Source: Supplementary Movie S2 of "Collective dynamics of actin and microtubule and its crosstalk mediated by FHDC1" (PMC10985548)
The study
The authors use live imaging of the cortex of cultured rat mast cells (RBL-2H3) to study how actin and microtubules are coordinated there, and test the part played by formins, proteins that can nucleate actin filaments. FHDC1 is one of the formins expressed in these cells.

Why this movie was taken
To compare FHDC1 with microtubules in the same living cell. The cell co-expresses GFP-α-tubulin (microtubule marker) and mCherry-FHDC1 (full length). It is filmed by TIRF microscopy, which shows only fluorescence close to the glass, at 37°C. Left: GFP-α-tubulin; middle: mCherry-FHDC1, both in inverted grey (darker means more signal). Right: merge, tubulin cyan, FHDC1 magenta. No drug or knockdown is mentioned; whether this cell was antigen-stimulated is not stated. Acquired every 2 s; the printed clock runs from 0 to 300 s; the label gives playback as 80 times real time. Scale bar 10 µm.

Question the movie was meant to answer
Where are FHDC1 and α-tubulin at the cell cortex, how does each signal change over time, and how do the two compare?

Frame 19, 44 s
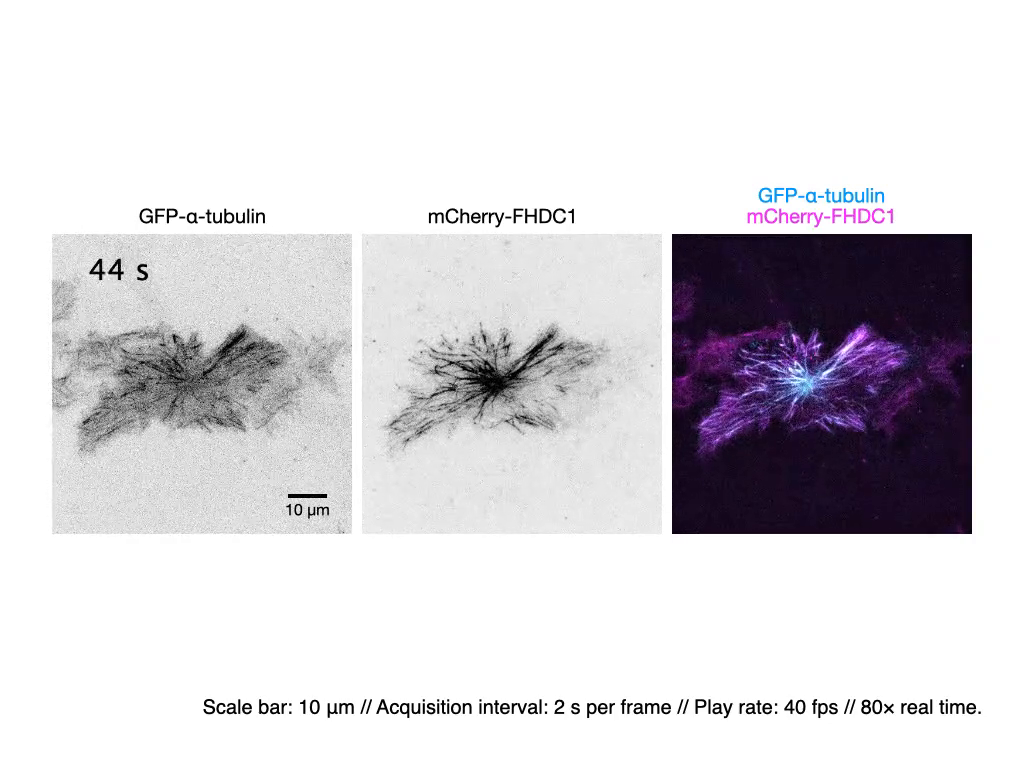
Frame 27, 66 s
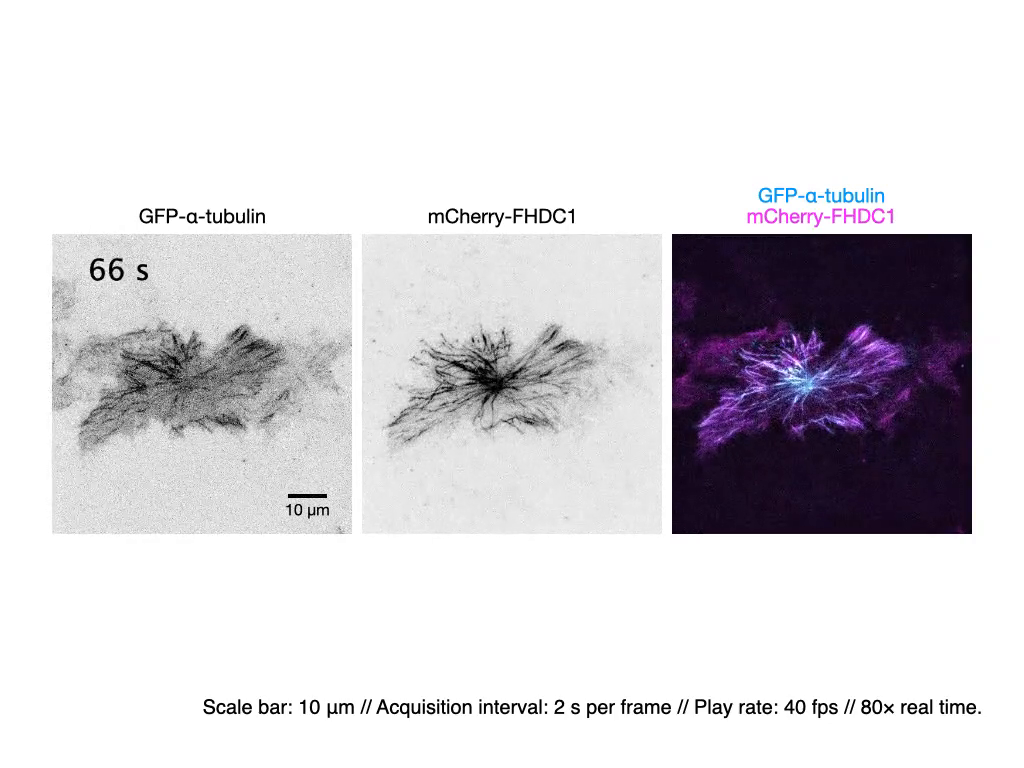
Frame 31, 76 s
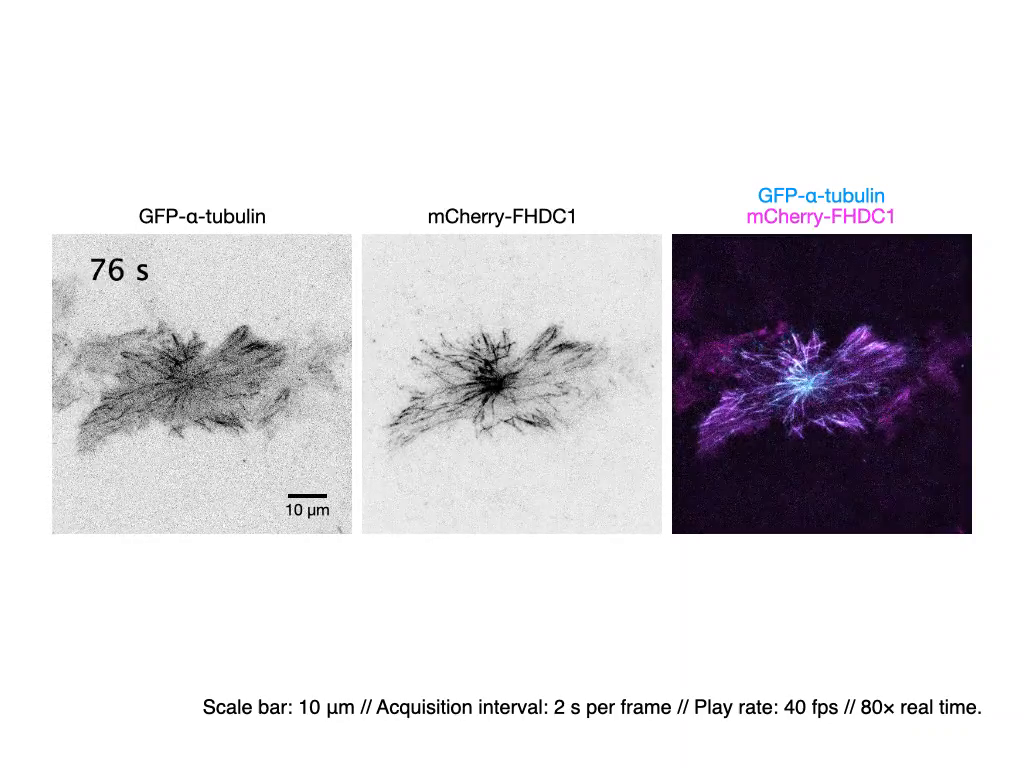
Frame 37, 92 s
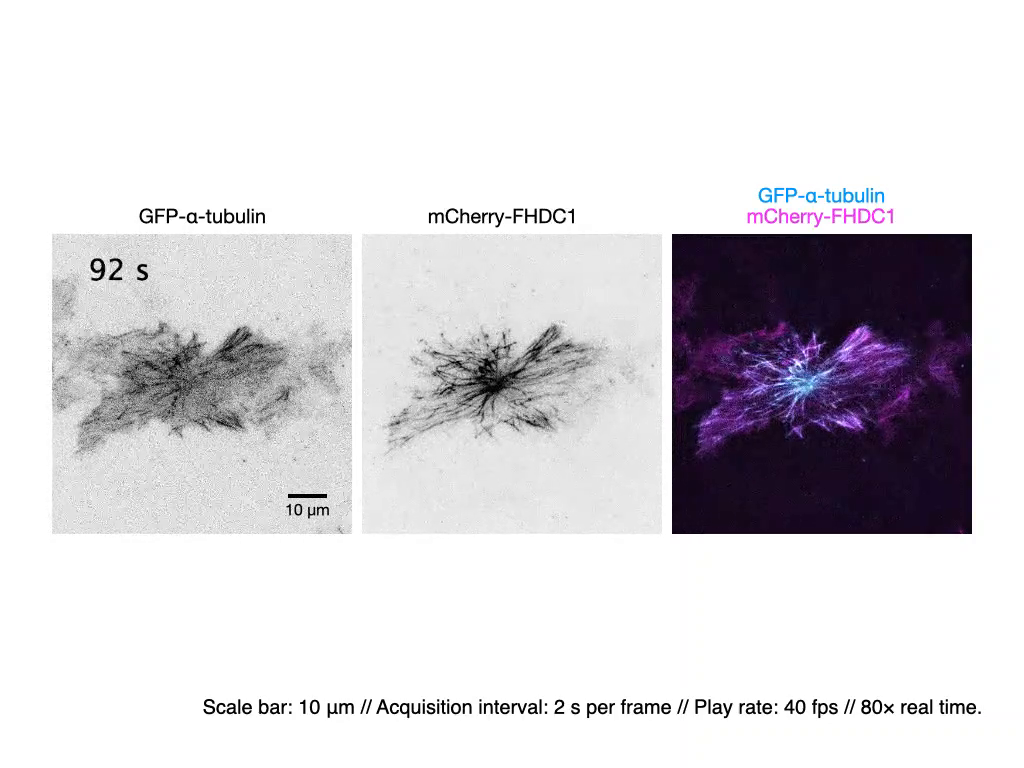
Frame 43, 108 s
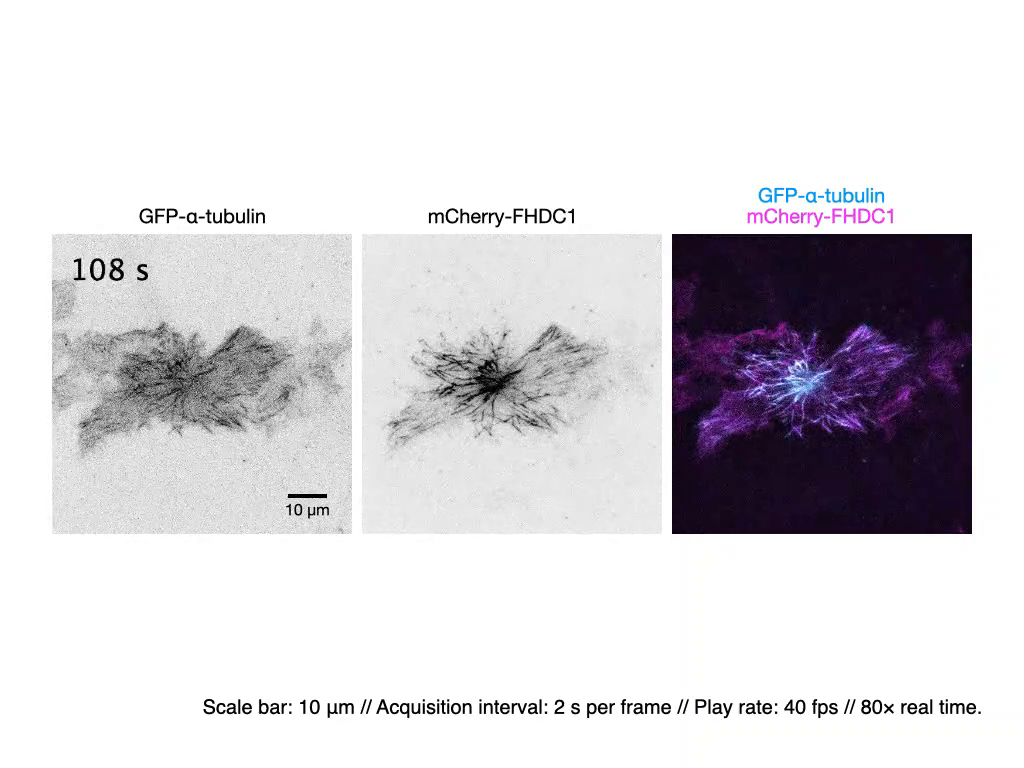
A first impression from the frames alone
Bundles lose their hub-side part first while outer segments remain. The upper-lobe bundle fades on its hub side by about 56 s and again by about 258 s, and the flank does so by 148 s, while distal segments stay visible. In an array with plus ends outward, plus-end shrinkage should remove the outer end first. The pattern therefore suggests distal anchoring at the cortex with inner lifting or splaying, or minus-end release or severing. The return of the upper-lobe bundle along nearly its old path by 92 s favours lifting, but individual filaments are not resolved. One counterexample at 186-194 s, where the outer part weakened first, shows the rule is not absolute.

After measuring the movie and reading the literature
Wave direction sets where microtubules fade first
In one mast cell, microtubule bundles near the glass sometimes fade first near the cell centre and sometimes first near the edge, and in a second cell the order matched the direction of a passing wave of the actin regulator N-WASP in 76 of 84 measured events; whether the microtubules shrink or move away from the glass is untested.

What could not be tested comes first. The main cell has no wave marker, no movie gives filament height, and no single microtubule was followed through a gap. The mechanism is therefore open.

The reader saw bundles lose their hub-side part while outer segments stayed. The pixels partly agree. In the upper lobe the loss moves outward from about 50 to 62 s, in FHDC1 and tubulin. Near 258 s it is clean in the neighbouring sector, but in the lobe itself the innermost part fades last. In the flank, 4-12 um fade almost together and only the outermost bin is later.

It is not a rule. The lobe's loss at about 100 s is rim-first. In this cell 54 of 99 FHDC1 losses have a clear front, 37 hub-first and 17 rim-first; tubulin is nearly balanced, 35 and 31. Recoveries run both ways too. These look like fronts crossing the cell at about 1 um/s rather than a property of one filament end.

Movie 4, one other cell, supplies N-WASP and EB1. Tubulin-loss and N-WASP fronts agree in 76 of 84 sector events where both are clear, against about 47 expected from the totals; neighbouring sectors are not independent, and 98 of 182 losses could not be scored. Tubulin is lowest 6-7 s after N-WASP in Movies 4 and 3. EB1 tracks run outward in 92% of moving tracks, so plus ends face out there.

The source paper already reports tubulin waves antiphase to actin and concludes depolymerisation rather than departure from the TIRF field. What is left as new is the direction dependence. Plus-end shrinkage cannot empty the base of one filament whose outer end remains, but an average over microtubules of mixed length could look hub-first.

Evidence on mechanism is divided. Comets ahead of an outward wave persist while inner tubulin and comets fall, yet EB1 spots halve behind the wave. Wave-linked membrane height changes of very roughly 140 nm are published for these cells, yet EB1 background dips only about 5% against 20% for tubulin, and N-WASP does not dip below its pre-wave level. Path memory is inconclusive in the main movie.

I commit to wave direction setting the order at 0.9 for the Movie 4 cell and 0.8, by inference, for the main cell. Special outer anchoring is unnecessary. Displacement and shrinkage stand level.

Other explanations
1. Plus-end shrinkage (the paper's account), 0.45. FOR: EB1 spots fall by about half behind N-WASP in both directions; Fig 7I-J shows tips shrinking as N-WASP arrives. With tips at many radii an outward wave would trim short microtubules first and look hub-first. AGAINST as sole cause: outer bundle signal can greatly exceed hub-side signal, though this is partly static; recovery fronts of about 1 um/s run both ways (main cell) against 0.21 um/s comets (another cell), but a front can outrun any one tip if many tips respond in turn.

2. Lifting or displacement, 0.45. FOR: PMC5762918 measured wave-linked membrane height, very roughly up to 140 nm, lagging F-BAR by a few seconds; tubulin's lag is 6-7 s. EB1 10th-percentile background dips about 5% with the same timing. AGAINST: tubulin dips about 20%, so uniform lifting is insufficient, and the EB1 dip may be lost lattice-bound EB1. N-WASP itself does not dip below its pre-wave level. Path memory after a dip v no-dip control is 0.64 v 0.47 in Movie 4 with a brightness bias, but only 0.59 v 0.55 in the main movie; there the pattern matched less well after recovery than at the dip in 65% of cases.

3. Special distal anchoring as cause of the order, 0.05. AGAINST: order reverses and outer segments also disappear. Anchoring itself untested.

4. Severing or minus-end release, 0.1. No fragment tracked; not excluded.

5. Focus, bleaching or compression, below 0.03. Losses are local, directional and in both channels.

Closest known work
NEAREST: PMC10985548 (source, opened). Same: travelling tubulin loss coinciding with N-WASP. Left as new: sorting losses by direction, showing that both hub-first and rim-first occur and that in one cell they follow N-WASP (76 of 84), which makes the single-direction shrinkage example incomplete as a test.

PMC5762918 (opened, searched passages): RBL waves with membrane height by SRIC; no microtubule result in the passages found.

PMC11378572 (opened for two search terms): formin and Arp2/3 order in mast-cell waves; matches only in references.

Abstract openings only: PMC3423385 (microtubule displacements under TIRF in adipocytes); PMC4595625 (two-wavelength TIRF height of microtubules); PMC3480493 (INF1/FHDC1 expression stabilises microtubules, a caveat here).

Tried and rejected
Hub-first as a rule: rejected; Movie 4 leans the other way, 35 v 77.

FHDC1 leaving before tubulin: in the main movie the median lag is 2 s by cross-correlation, 3 s for falls and 1 s for rises, at a 2 s interval. The longer fall lag is not explained by a fixed channel delay alone, but Movie 3 gives the opposite sign, tubulin 1 s ahead of FHDC1. Not claimed.

Return along the old path by 92 s: lobe-inner pattern 48 v 92 s correlates 0.92, but is 0.88 at 58 s, during the loss, so it does not test regrowth.

Path memory: inconclusive. EB1 burst during refilling: no clear overshoot, not decisive. First Movie 4 montage had a wrong time conversion, corrected from the printed clock.

